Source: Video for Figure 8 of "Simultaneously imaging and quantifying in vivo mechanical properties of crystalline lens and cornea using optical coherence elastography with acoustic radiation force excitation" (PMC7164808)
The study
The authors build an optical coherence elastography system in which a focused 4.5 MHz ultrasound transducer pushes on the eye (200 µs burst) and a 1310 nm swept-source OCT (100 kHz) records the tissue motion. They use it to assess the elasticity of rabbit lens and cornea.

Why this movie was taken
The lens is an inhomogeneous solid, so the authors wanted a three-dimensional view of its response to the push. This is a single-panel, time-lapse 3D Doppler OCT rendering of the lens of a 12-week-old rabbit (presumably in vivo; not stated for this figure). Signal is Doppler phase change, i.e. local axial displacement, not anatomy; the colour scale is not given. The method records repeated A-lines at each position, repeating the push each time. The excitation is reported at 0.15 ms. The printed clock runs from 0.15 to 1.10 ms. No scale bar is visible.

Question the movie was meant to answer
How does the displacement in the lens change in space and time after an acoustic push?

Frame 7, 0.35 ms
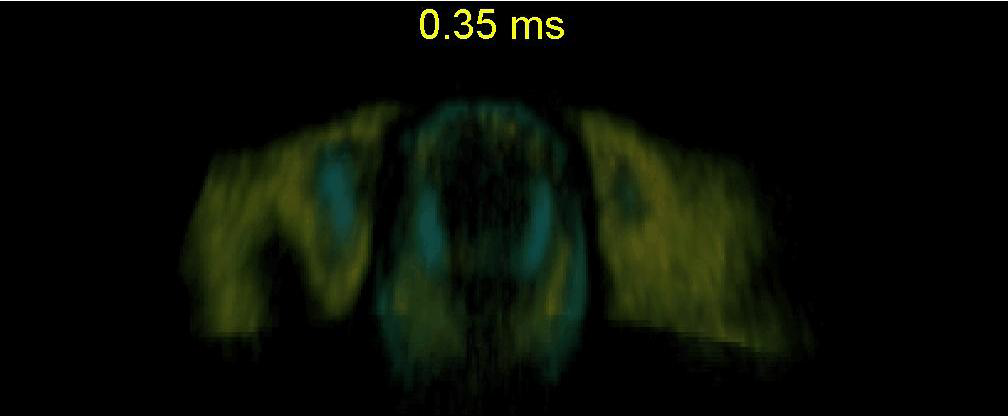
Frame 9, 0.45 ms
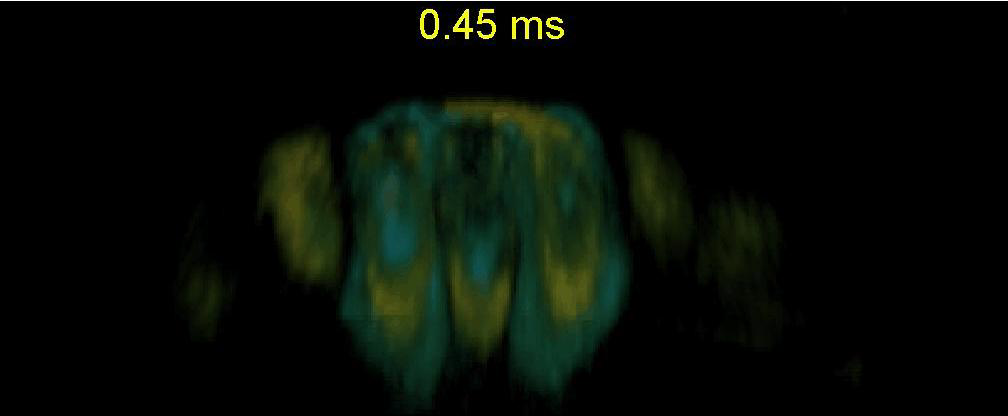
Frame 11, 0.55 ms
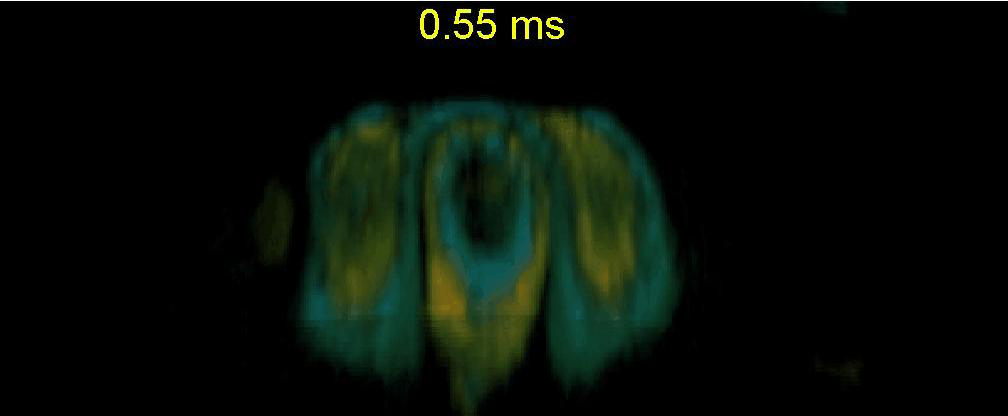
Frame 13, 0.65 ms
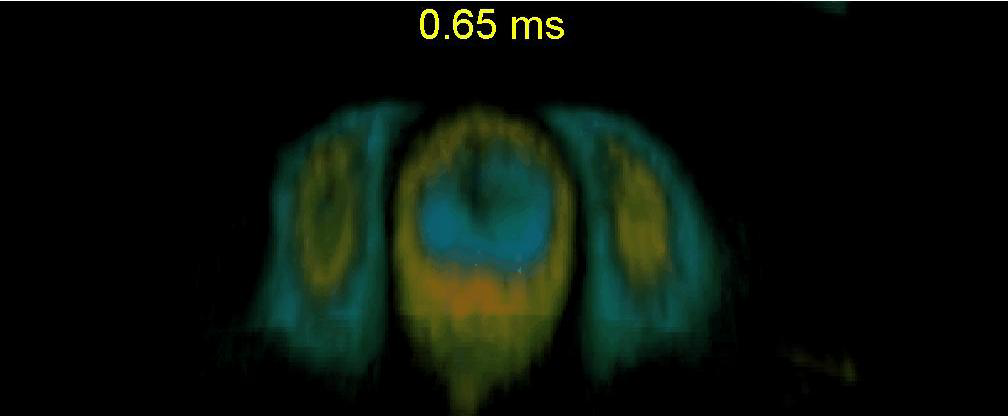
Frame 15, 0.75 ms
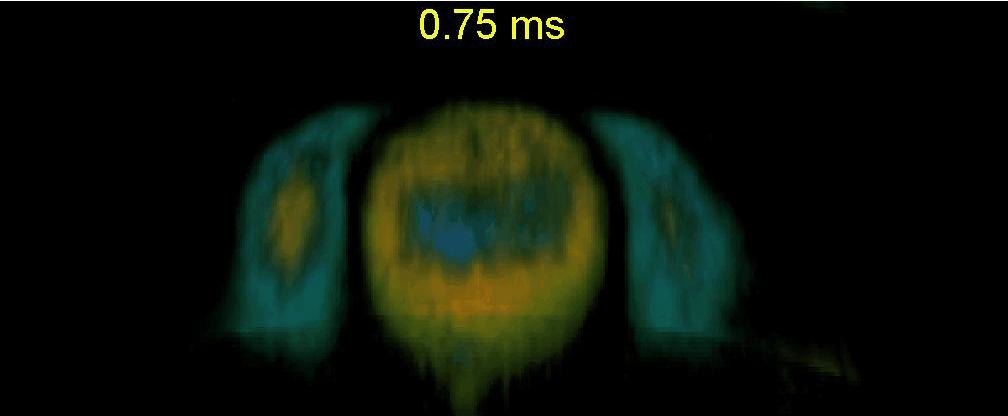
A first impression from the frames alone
Recoil builds up gradually, then ends without overshoot: energy leaving as shear may explain this better than heavy viscosity. Seen: the focus is quiet at 0.35 ms, gains nested phase contours through about 0.50 to 0.60 ms, loses them by 0.80 ms and is nearly silent by 1.00 ms with no clear opposite phase. Inference: a simple overdamped spring recoils fastest as soon as force ends. A delayed speed peak implies inertia, which in a lightly damped local spring should give overshoot. A focus that radiates its energy sideways gives a push half-cycle and a return half-cycle and then stops, with duration set by beam width and shear speed. This challenges the emphasis on viscosity in the earlier notes.

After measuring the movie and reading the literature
Pushed lens springs back once, without ringing
In two of two movies of living rabbit lenses, tissue under a brief ultrasound push moves back once and stops with little visible rebound; energy leaving as a wave could explain this, but these records cannot separate that from viscous damping.

The tests that would decide this claim, changing focal width and burst length separately and comparing matched elastic and viscous gels, are absent from the paper's movies. What follows therefore shows sufficiency of an explanation, not its truth.

In 2 of 2 in vivo movies the lens on the push axis is driven one way, returns once after a delay and falls silent. In the main movie the axis is dark at 0.35-0.40 ms, fills with nested contours by 0.50-0.60, loses them by about 0.80 and is almost black soon after 1.00 ms. The contours are best read as phase wraps: the published scale of +/-0.24 um is one cycle, so blue within orange is a fast return stroke, not reversed motion. The stroke rises within 0.1-0.2 ms, so 'gradually' is too strong.

The cleaner movie 5 starts at about 0.36 ms, reverses at 0.69, returns fastest at 0.84-0.86 and stops by 1.00 ms, with almost no opposite trough. The colour score is weak near zero, so a small overshoot may be hidden. Absence is not universal: a deep axis column reverses in the main movie and 2 of 2 ex vivo kymographs show a later opposite phase.

Can sideways radiation explain the shape? A simple shear-wave model without viscosity gives a delayed single recoil and no overshoot at 3.26 m/s, near the paper's 3.01. But several measurements go against it. Viscosity barely changes the fit. The fit needed a late onset and strong smoothing. It predicts an outgoing recoil with a tail, whereas in movie 5 recoil stays within about 0.6 mm and ends nearly together, although in the main movie its edges do spread. It lacks the early opposite flanks, and a finite-length version fitted worse. A spring with inertia near critical damping fits the axis as well (R2 0.78), and even heavy damping does (0.76); only light local damping fails. So the first reader's choice between radiation and heavy viscosity is not resolved. I hold radiation as main cause at about 60%.

The paper plots equivalent kymographs but, in the text read, does not discuss recoil shape. The idea is established: a review I opened states that stress relaxes across the push beam at shear speed, giving bandwidth Cs/d, and another paper warns that inertia confounds on-axis viscosity. What remains is a caution, not a discovery: silence after recoil is not by itself evidence of heavy lens viscosity.

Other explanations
1) Inertial spring near critical damping: delayed peak and no overshoot, no radiation needed; the first reader omitted it. Axis-only R2 0.777 at zeta 1, 0.773 at 1.5, 0.766 at 0.7, 0.760 at 3, 0.722 at 0.5, 0.624 at 0.3, 0.429 at 0.1. Not comparable with the wave-map R2. It rejects light local damping but not heavy; its damping may be radiation, viscosity or both. It does not describe the travelling wave. As mainly viscous damping, about 22%.
2) Massless overdamped spring: fastest return at force-off. Disfavoured by the delayed reversal and recoil peak unless Doppler windowing delays the signal; the window is not stated. But heavily damped zeta 3 still fits the axis with R2 0.760 (late onset and 0.07 ms smoothing), so it is not excluded. About 10%.
3) Cornea or globe motion setting the recoil: in movie 5 the corneal sign change at 0.96 ms coincides with the recoil's end; later correlation is 0.37, and a strong corneal phase (-71) at 1.04 has almost no lens counterpart (-0.9). Main cause about 6%; a contribution is possible.
4) Display effect hiding a small overshoot: about 25% and not exclusive of the others. Supported by weak later bands in movie 5 and the black floor in the main rendering. It could not hide an overshoot as large as the recoil.

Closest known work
Nearest: PMC5745712 (opened). For a short push, wave bandwidth is set by stress relaxation across the beam at shear speed, BW about Cs/d (Eq. 44), and push time should be below about d/Cs (Eq. 45). Same mechanism and scaling; differs in being general. What is left: only its application to recoil shape in these lens records, which is untested here.
PMC10034121 (opened): porcine lens shear viscosity 0.89 Pa.s intact, 0.28 without capsule, from wave dispersion ex vivo; so lens viscosity is real.
PMC13370395 (opened): VisR viscosity is confounded by stiffness through 'complex system inertia'; same caution, in ultrasound.
PMC10488803 (opened): fits on-axis ARF-OCE response to Kelvin-Voigt; the reading the finding warns about.
PMC4594908 (opened): focal displacement and outgoing shear wave from one push by MRI; no recoil-shape test.
PMC5180181 (opened): corneal wave profile narrows as stiffness rises with the same source.
PMC3262278 requested, not available. PMC12395863 and PMC5995137 seen only in search results.

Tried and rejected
3D incompressible source, Gaussian length sigma 0.5 mm: worse fit (R2 about 0.50); 1.0 mm not reached in the time limit. Estimating viscosity from the recoil: rejected, R2 insensitive. Full temporal unwrapping of the main movie: rejected because of projection, multiple wraps and 50 us steps. Recoil duration against age in Fig. 6: not used, since push amplitude, source width and display floor are uncontrolled. Cornea overlay as main cause: disfavoured.

